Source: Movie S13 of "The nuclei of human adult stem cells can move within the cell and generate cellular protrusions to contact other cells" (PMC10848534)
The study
The authors culture mesenchymal stem cells from the bone marrow of healthy human donors (passages 3-4), put them in a neural induction medium (retinoic acid and dibutyryl cAMP, serum-free), and follow the cells and their nuclei by live imaging.

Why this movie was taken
It is one of a set of recordings following individual nuclei during neural induction. Cells were transfected with histone H2B-eGFP, which labels chromatin and so shows the nucleus (green); untransfected cells have no green. The single panel overlays green fluorescence on phase contrast (grey). Widefield microscope, 40X objective, one image every 10 min, within the first 70 h after induction medium was added. The exact start and end times of this clip are not stated, and no clock or scale bar is visible in the frames seen. Many movie frames are repeats (about 423 distinct). Arrows were added by the authors.

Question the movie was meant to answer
What, if anything, happens to the shape and position of the labelled nucleus, and to the cell containing it, over time in neural induction medium?

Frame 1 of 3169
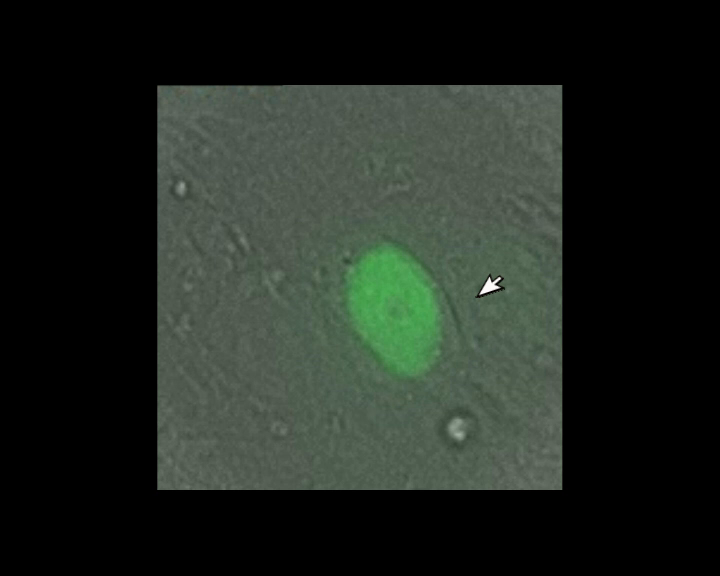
This is a mesenchymal stem cell from human bone marrow, a flat, crawling cell whose nucleus is normally pressed into a smooth oval. In adherent cells generally, actin cables over the nucleus and microtubules around it pull and push through the LINC complexes that span the nuclear envelope, while the lamina beneath and the chromatin itself resist. The induction medium could disturb this balance: retinoic acid acts on transcription through nuclear receptors, and dibutyryl cAMP activates PKA, which in many cells lowers RhoA-driven contractility. The movie asks whether the nucleus then deforms or moves, and how the cell changes with it.

For now the cell looks like a spread interphase cell. H2B-eGFP shows decondensed chromatin filling a single smooth oval, with no condensed chromosomes, lobes or fragments; the small dim spot near its centre is probably a nucleolus, which excludes most chromatin. The cytoplasm gives so little phase contrast that its borders are hard to trace, as expected of a thin, well-attached cell. A fine curved line along the nuclear flank, on the side the arrow marks, could be a cell margin, a membrane fold or a fibre bundle. If induction has begun to act, this nucleus does not yet show it.

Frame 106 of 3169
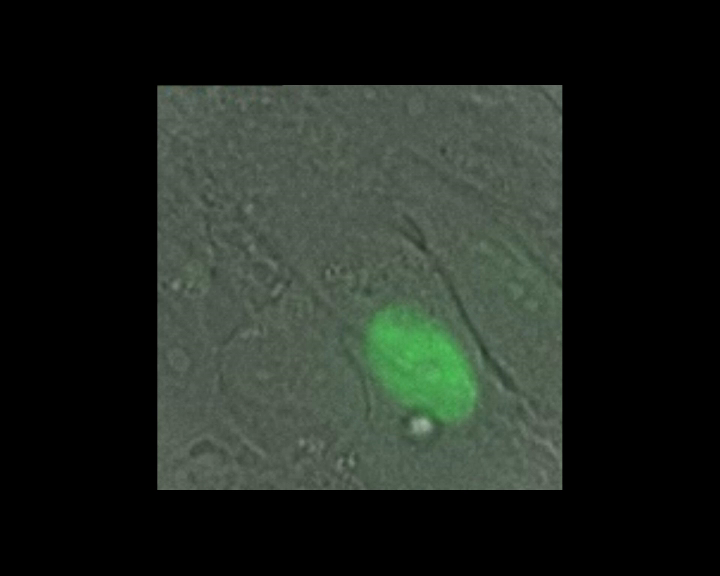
The nucleus is moving and turning while keeping its shape, so forces are acting on it without yet deforming it. It shifts steadily by a little under half its length. Its long axis first swings nearly upright, then tilts back well past its starting angle, mostly in the last third of the interval. Its projected area and outline hardly change. The faintly fluorescent area beside it stays almost in place, which argues against stage drift. If repeats are even, this took a little over two hours.

The line along the flank is present throughout, and it follows the nucleus as a long curved edge; in the last image it suddenly looks sharp and forked, and a shorter one appears on the opposite side. That jump comes with refocusing, so it is not evidence that the cell narrowed just then. The line now looks more like a cell margin or thickened fold than a nuclear feature, and the nucleus turns roughly parallel to it. Granules, probably organelles, collect behind the nucleus. Actin or microtubule motors could do this through LINC complexes; ordinary migration could too. H2B stays in one smooth oval, with no sign of mitosis or fragmentation.

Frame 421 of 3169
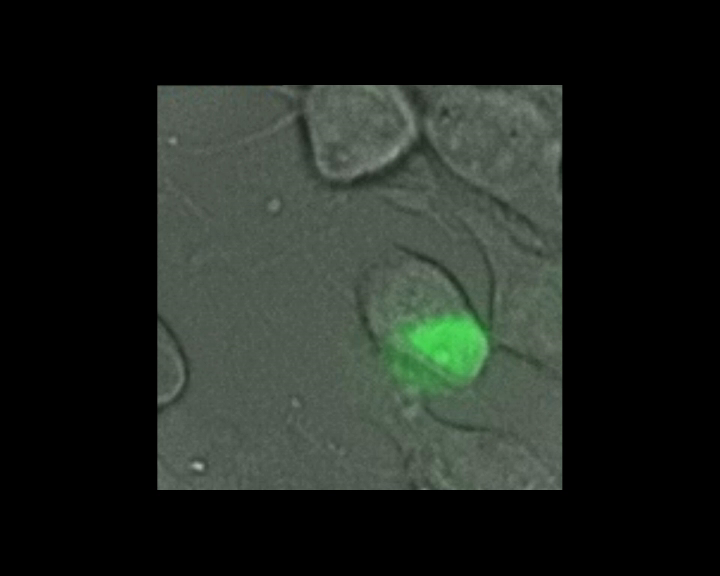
The cell is retracting its spread cytoplasm into a compact body, and the nucleus, which kept its oval until late in the interval, now deforms. If repeats are even, this took about seven hours. Granular cytoplasm first gathers into a dome beside the nucleus, bounded by the dark margin, which bends around it, so general retraction fits best. Neighbours also pull in, leaving bare substrate, thick cell bodies and thin strands, so the response is shared. Lower RhoA activity and lost stress fibres could explain it: in prostate cancer cells, raised cAMP rounds the body within an hour through PKA phosphorylation of RhoA [PMC3510439]. Serum withdrawal could too.

A groove continuous with the opposite margin deepens slowly across the nucleus. Then, within roughly the last 50 minutes and over several successive images, H2B divides along that line into a bright part and a dim part, and the bright part shrinks to a wedge with one straight edge. The bright area falls by more than half while total H2B signal drops by only about 15%, so chromatin is being piled up in projection, not lost. The nucleus is probably thickening or folding over along the line, where the margin or a fibre bundle crosses it. In rounded fibroblasts the lamina has surplus area stored in folds [PMC10308086], which would make such a crease cheap. I see no mitotic chromosomes or fragments, but early pyknosis is not excluded.

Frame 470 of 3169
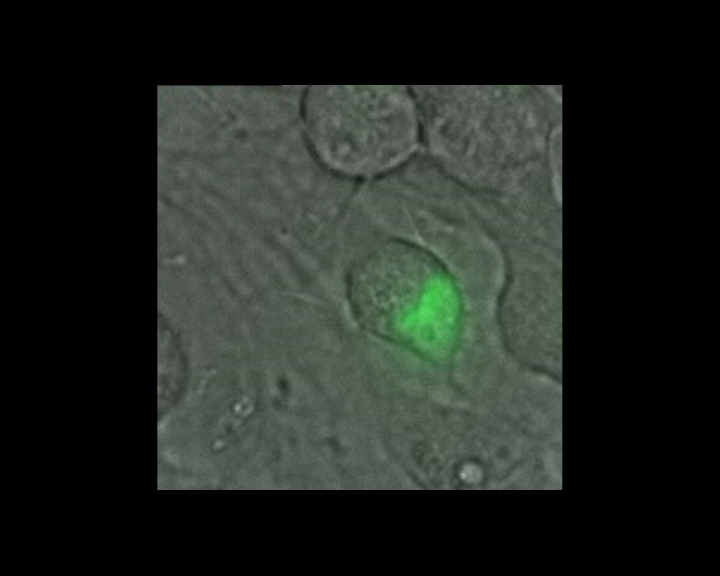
The cell body has rounded up within a thin skirt of cytoplasm, and the nucleus, pushed against one side, is becoming kidney-shaped. The dark margin now nearly encloses the body. The H2B mass swings upright and its face toward the granular cytoplasm becomes notched, then both hold with little change. The granules gather near the notch; centrosome and Golgi often occupy such a hollow, so microtubules or crowded organelles could be indenting a nucleus no longer flattened by actin cables, but neither is labelled.

The dim remainder keeps a recognisable edge beside the bright wedge for the first 20 to 30 minutes, then shrinks and blurs into a halo. It was probably a thin sheet of the nucleus being drawn in behind the thicker part, so the nucleus finishes its collapse here; out-of-focus light adds to the blur. The crease fades with it, so the margin is not holding a permanent cut. One smooth, unfragmented H2B mass that stops shrinking makes pyknosis less likely. Over the same step, the supposedly bare substrate shows fine fibres and folds: thin cytoplasm may have been there or spread in, but a focus change could explain it.

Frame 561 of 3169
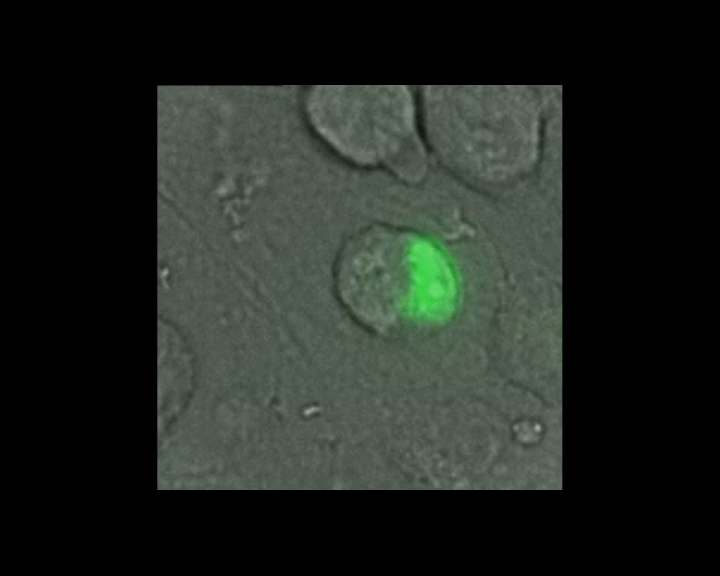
The rounded cell is now remodelling its nucleus without spreading out again. If repeats are even, over about two hours the nucleus slides roughly 30 degrees around the body's edge. Its outer face stays curved against the margin, while the lobe pointing into the granular cytoplasm sharpens, then draws in, leaving a shallow crescent. Granules remain on the hollow side. The crowded cytoplasm probably presses the nucleus against the cortex, with microtubule motors perhaps turning it; passive repacking could do the same. H2B stays in one mass of similar length, and a round spot, probably a nucleolus, is visible at the sharpest moments, further weakening pyknosis.

Fibres in the thin skirt fade and return with focus, so the earlier abrupt appearance of cytoplasm on "bare" substrate was probably focal. One rounded neighbour pushes out a corner that becomes a blunt, granule-poor lobe: cortical activity that could be a bleb or an early process.

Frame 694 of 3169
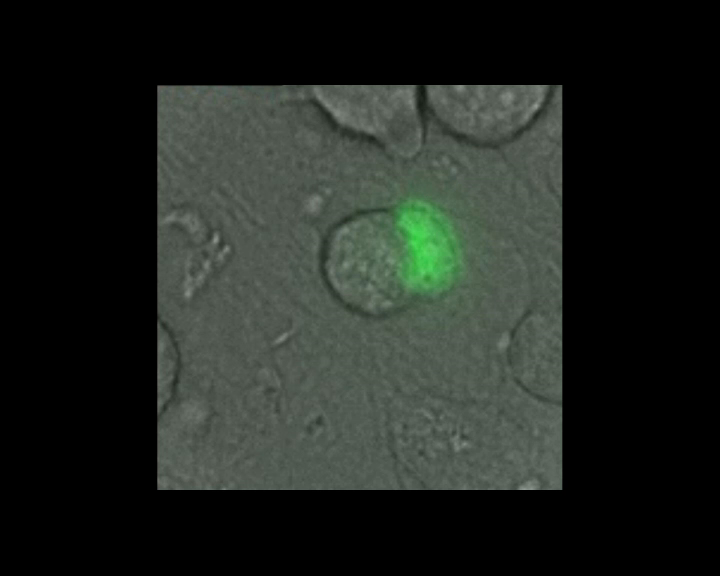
The nucleus is still mobile at the cell's edge, and it now bulges beyond the rounded body. If repeats are even, about three hours pass. It first slips slightly around the margin, then in roughly the last half hour slides back further than the body itself moves. Its hollow face deepens again into a bean shape against the granules, and a shoulder forms where nucleus and body meet. A two-way slide suits a nucleus loosely held and pushed by motors or shifting cytoplasm better than one-way crowding, though the driver is unlabelled. H2B stays unfragmented; its dimmer, fuzzier signal from midway comes with a focus change, so it is not evidence of chromatin loosening.

The neighbour's lobe draws in to a small bump, persists there for over an hour while its outline fades and returns with focus, then lengthens again from the same place in the last hour. A single pliable protrusion that shortens and re-extends fits this better than repeated blebs, which in other cells typically come and go within minutes; whether it is an early process cannot be told. Another neighbour's margin becomes sharply rounded, so retraction is probably still spreading through the culture.

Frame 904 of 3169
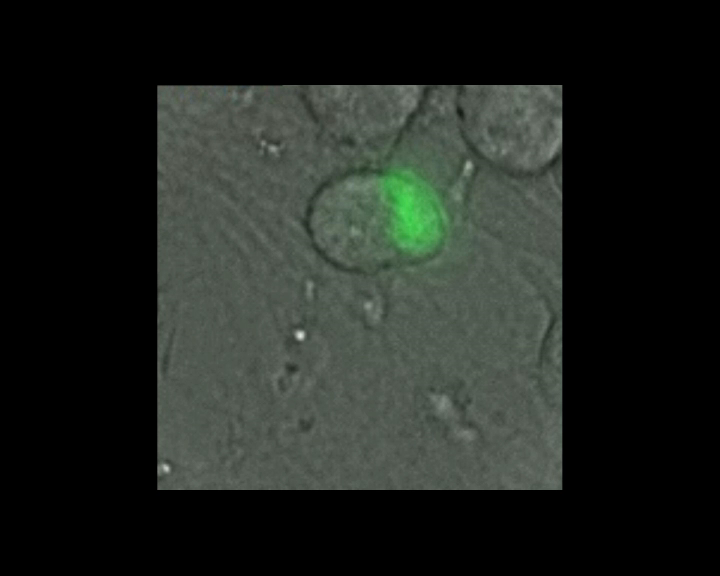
The nucleus stays off-centre and deformable, but its bulge is now absorbed into one egg-shaped cell outline. If repeats are even, about four and a half hours pass. At first the nucleus tilts and bulges, with a clear shoulder beside the granular body; then it swings back nearly upright as the shoulder largely smooths out, and tilts again a little at the end. Its deep hollow becomes shallower while its outer face follows the cell margin. Nucleus and outline tilt together, but the granules fill whatever space the nucleus leaves, so this cannot separate rocking of the whole cell from a nucleus moving inside it. Cortical tension and cytoplasmic pressure could reshape both. H2B remains one unfragmented mass.

The neighbour's lobe reaches or nearly touches this cell, narrows to a thin connecting strand, then draws back. Having lasted for hours, it behaves as a transient protrusion, though its neural identity is unproven. The labelled cell finally shifts toward that neighbour, perhaps through residual adhesion or traction.

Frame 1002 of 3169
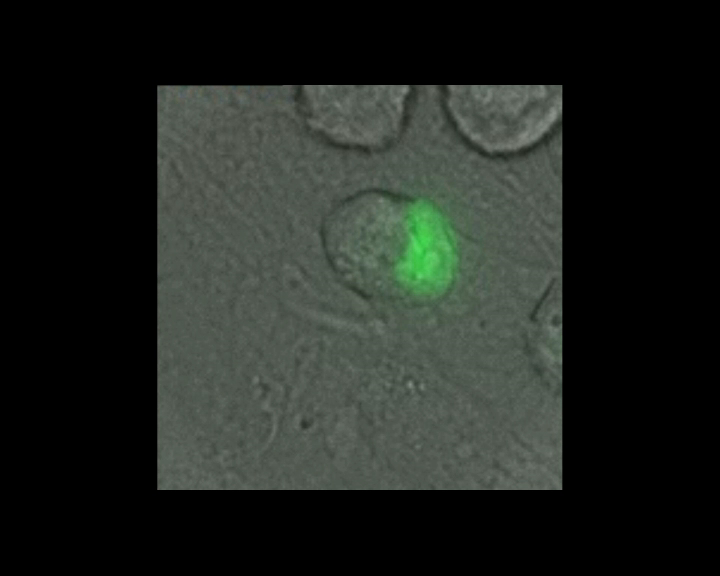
The labelled cell and its neighbour re-form a contact and then part, and the nucleus changes shape alongside. If repeats are even, this takes about two hours. The neighbour first tapers into a cone attached where nucleus and cell body meet. The nucleus tilts, and its end nearest that contact lengthens to a blunt point. It then swings upright while the cells still touch, so the contact alone does not set its angle. Later the bridge thins and disappears, the neighbour rounds, and the two cells move in opposite directions, which stage drift cannot explain.

The taper and separation suggest adhesion under tension, strengthening the traction idea. The parting, spread over roughly the last 40 minutes, looks more like gradual detachment than snapping, though 10-minute sampling could miss a fast recoil. Pull through the cortex could have drawn out the nucleus, but internal motors or cytoplasmic pressure remain possible. H2B ends as one off-centre bean with a visible round spot, probably a nucleolus, and its hollow still faces the granules.

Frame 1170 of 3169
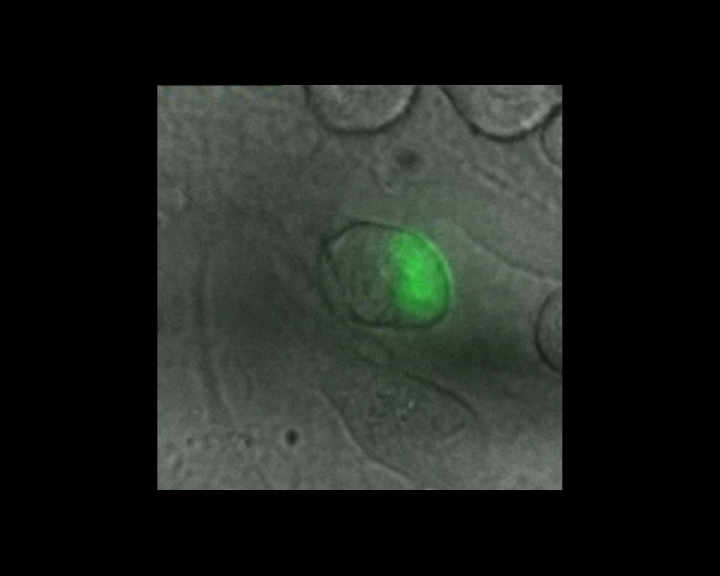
The nucleus is relaxing from a bean into a half-moon while staying at one end of the cell. If repeats are even, this takes a little under four hours. Its hollow largely fills in during the first third, leaving a nearly straight face against the granular cytoplasm. A firm, permanent dent is therefore unlikely; it was probably held open by shifting organelles or pressure. The outer face keeps following the cell margin, consistent with confinement by a tense cortex. The nucleus later tilts, then partly swings back, and H2B remains one unfragmented mass with round, nucleolus-like spots.

The granular end stays rounded in most views. It looks folded or angular in only a couple of separate images, one of them the shaded final view, and is smooth between them, so I cannot read this as lasting ruffling or renewed attachment; no process grows out. Beyond that end, a cell previously visible mainly as granules acquires a tapered outline and visible nucleus over about half an hour, across successive images, and keeps it more faintly afterwards. It probably retracts and thickens for a time, though focus affects how much shows. Another neighbour's visible margin is rounded, so cells are still responding at different times.

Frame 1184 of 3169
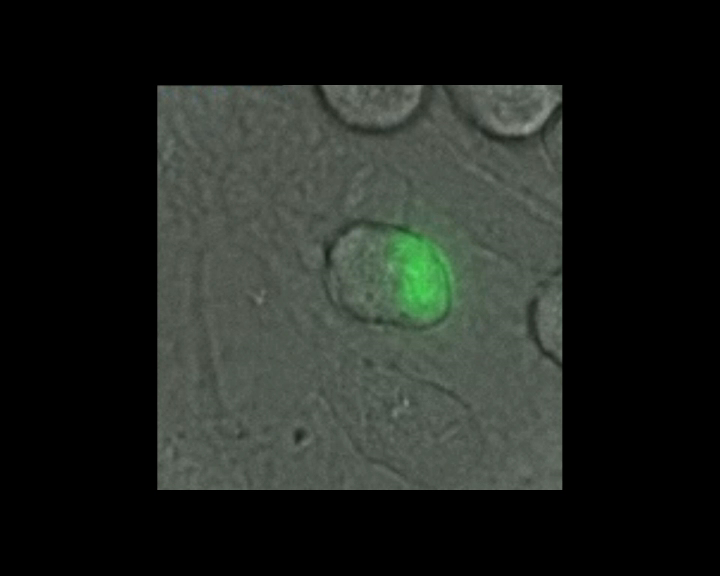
The nucleus holds its place and half-moon shape at the end of the cell, and nothing in the cell clearly changes. Even repeats would make this about 20 minutes, just two images, the first of which is partly shaded. Once the shading has gone, the granular end is again a nearly continuous rounded outline with only a small knob outside it. Because the margin was equally smooth just before the shaded view, that view's folds probably came from focus and shading, not from ruffles being drawn in.

A slight dip shows where nucleus and body meet, and the inner nuclear face is faintly hollow, consistent with a soft nucleus adjusting to its surroundings. H2B remains one unfragmented mass. Two rounded neighbours shift slightly in different directions while the thin cytoplasmic edges nearby stay put, so they move independently, not with the stage.

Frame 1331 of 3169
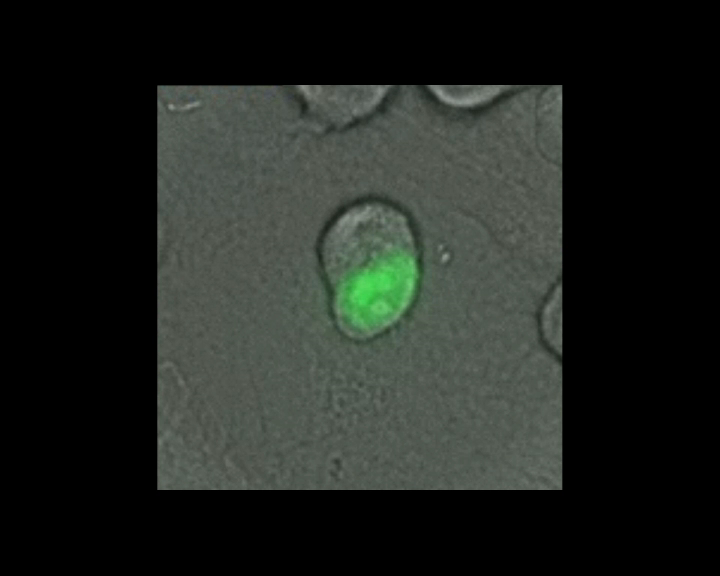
The cell is turning its whole nucleus-to-cytoplasm axis, and the nucleus plumps from a half-moon into a fuller oval as it goes. If repeats are even, about three hours pass: the axis tilts slowly at first, by about 10 to 15 degrees, then swings steadily through most of a turn of a little over 70 degrees in the second half. The granular end and the egg-shaped outline turn with the nucleus. Rolling of a loosely attached cell would look like this, but so would a nucleus sliding under the cortex while granules fill the space it leaves, and no fixed mark on the surface decides between them.

Midway a waist deepens on one side between nucleus and granules, then eases, so cortical tension may help push the nucleus outward. Its inner face ends almost flat or slightly convex, further evidence that the hollow was reversible; a changed viewing angle could also expose a broader side. H2B stays unfragmented around a clear round spot that is poorer in H2B, probably a nucleolus. The thin cytoplasmic edges fade as the rounded cells sharpen, probably from focus rather than retraction. One rounded neighbour develops a ragged margin, suggesting local ruffling or small protrusions.

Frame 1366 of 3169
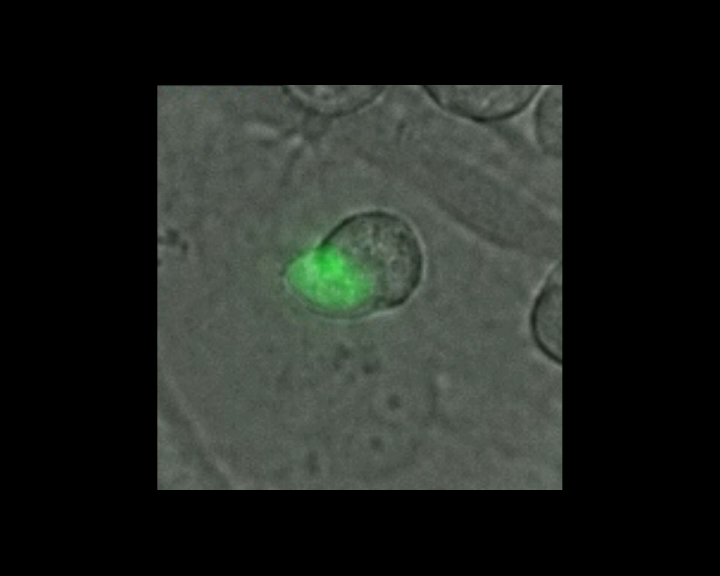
The nucleus keeps swinging the same way, by roughly another 80 degrees around the granular body, and ends bulging beyond it. If repeats are even, the interval is about 50 minutes. The axis moves about 20 degrees, pauses for some 10 minutes, then advances in growing steps, the largest of about 35 degrees in the last 10 minutes or so. This is faster than the preceding turn. The granular end stays round and almost in place while the nuclear lobe moves, which fits a nucleus sliding beneath the cortex at least as well as the whole cell pivoting about a local attachment.

A slight waist forms and largely eases, then a sharper notch cuts in on the leading side, where nucleus and body meet. The margin over the nucleus first draws out into a corner ahead of it, and H2B changes from a broad oval to a mass tapering outward, probably squeezed by local cortical tension or cytoplasmic pressure; tilting could also alter its profile. It remains one unfragmented mass. The brighter patch at the notch may be thicker chromatin, not condensation.

The thin cytoplasmic edges return with focus, confirming they had not retracted.

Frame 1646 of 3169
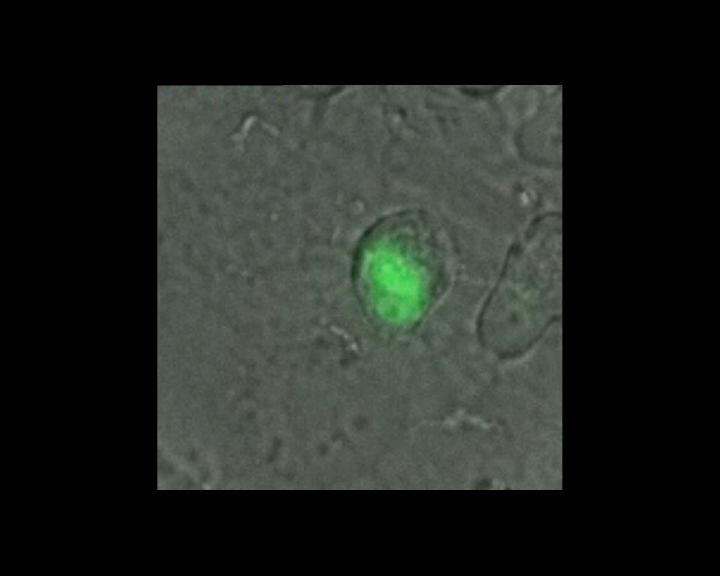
The nucleus alternates between bulging out and being tucked in, then ends as a fuller, unevenly bright mass lying further across the cell. If repeats are even, about six hours pass. It first swings upward and bulges behind a sharp notch, while a loose round cell lies close by for roughly 40 minutes and then goes. It settles for a few hours as a half-moon inside an almost circular outline. A smooth cortex can therefore reabsorb the bulge, so that squeeze was temporary. It swings up again as a hollow-faced bean, and within roughly the last hour shifts to the opposite end of its range. Cytoplasm is now visible between H2B and the margin it had hugged. The nucleus may have been released from that cortex, or the cell may have tipped to show its broader face. A brighter band now crosses the H2B mass, perhaps where the nucleus overlaps itself; it remains unfragmented.

The cell shifts toward its neighbour, and in the final image its margin forms a corner facing it, with a faint line between them, perhaps a thin strand. As more of that neighbour enters the view it is elongated and waisted, so not every cell here is round.

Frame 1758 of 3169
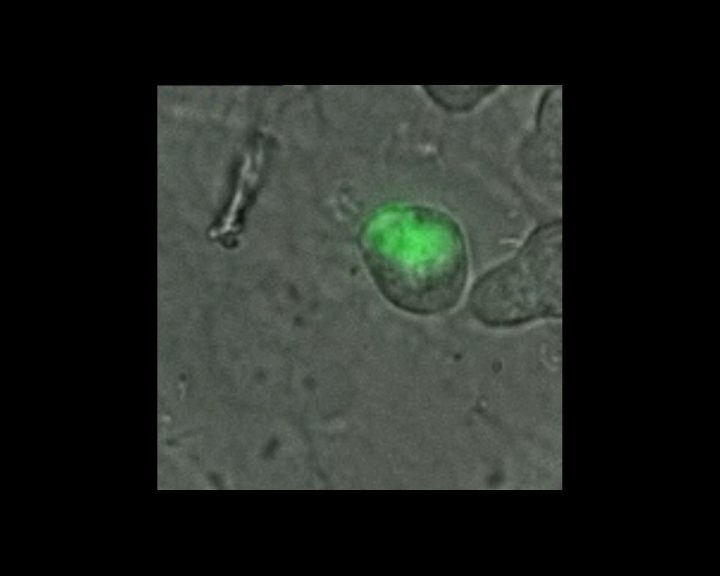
The nucleus opens into two lobes and keeps them while it moves to the opposite end of the cell, so it is both very pliable and free to move. If repeats are even, this takes about two and a half hours. H2B is first a compact mass with a brighter band across it; within about an hour it lengthens until it spans the cell, with an indentation on its outer side and two unequal lobes joined by a broad bridge. Earlier hollows faced the granules, so organelle crowding there cannot explain this one; cortical squeezing, a perinuclear cytoskeletal band or a pocket of cytoplasm could.

The lobed nucleus then turns and lies nearer the cell's middle, before reaching the other end within roughly the last 20 minutes, with cytoplasm now on its former side. There it looks broader and shorter, but two rounded lobes with a bright overlap can still be made out, so it has not rounded up; the lobes are probably seen partly end-on. The nucleus may have crossed the cell, or the cell may have rolled. I see no condensed chromosomes or separation, so this is not division.

The neighbour, briefly linked by a thin strand, tapers and nearly touches this cell. The nucleus does not follow, which weakens contact traction as its main driver.

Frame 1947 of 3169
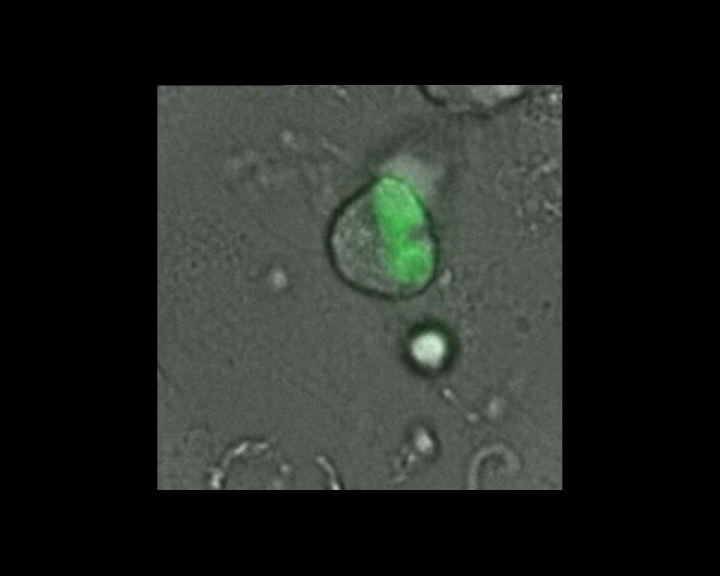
The nucleus keeps two unequal lobes joined by a bridge of chromatin, and this shape lasts while the cell's contents turn. If repeats are even, about four hours pass. The lobes, overlapping at first, lie side by side again within roughly the first 40 minutes, and the cleft then deepens on the side away from the granules. The cell margin first bulges around the nucleus, then smooths into one outline over the cleft with cytoplasm inside it. A cortical furrow is therefore less likely to be holding the cleft open; a perinuclear cytoskeletal band or trapped organelles could be. The bridge persists and no condensed chromosomes appear, so this is still not division.

Nucleus and granular side turn together by about 50 to 60 degrees. The cell may roll, or the nucleus may swing inside it while granules fill the space; this view cannot tell. The neighbour touches the smaller lobe's end for about an hour and a half, then parts, yet the cleft remains, so contact is not needed to maintain it. The neighbour then withdraws from the view within about 10 to 20 minutes; a small, refractile round body appears in its place, possibly a detached or dying cell.

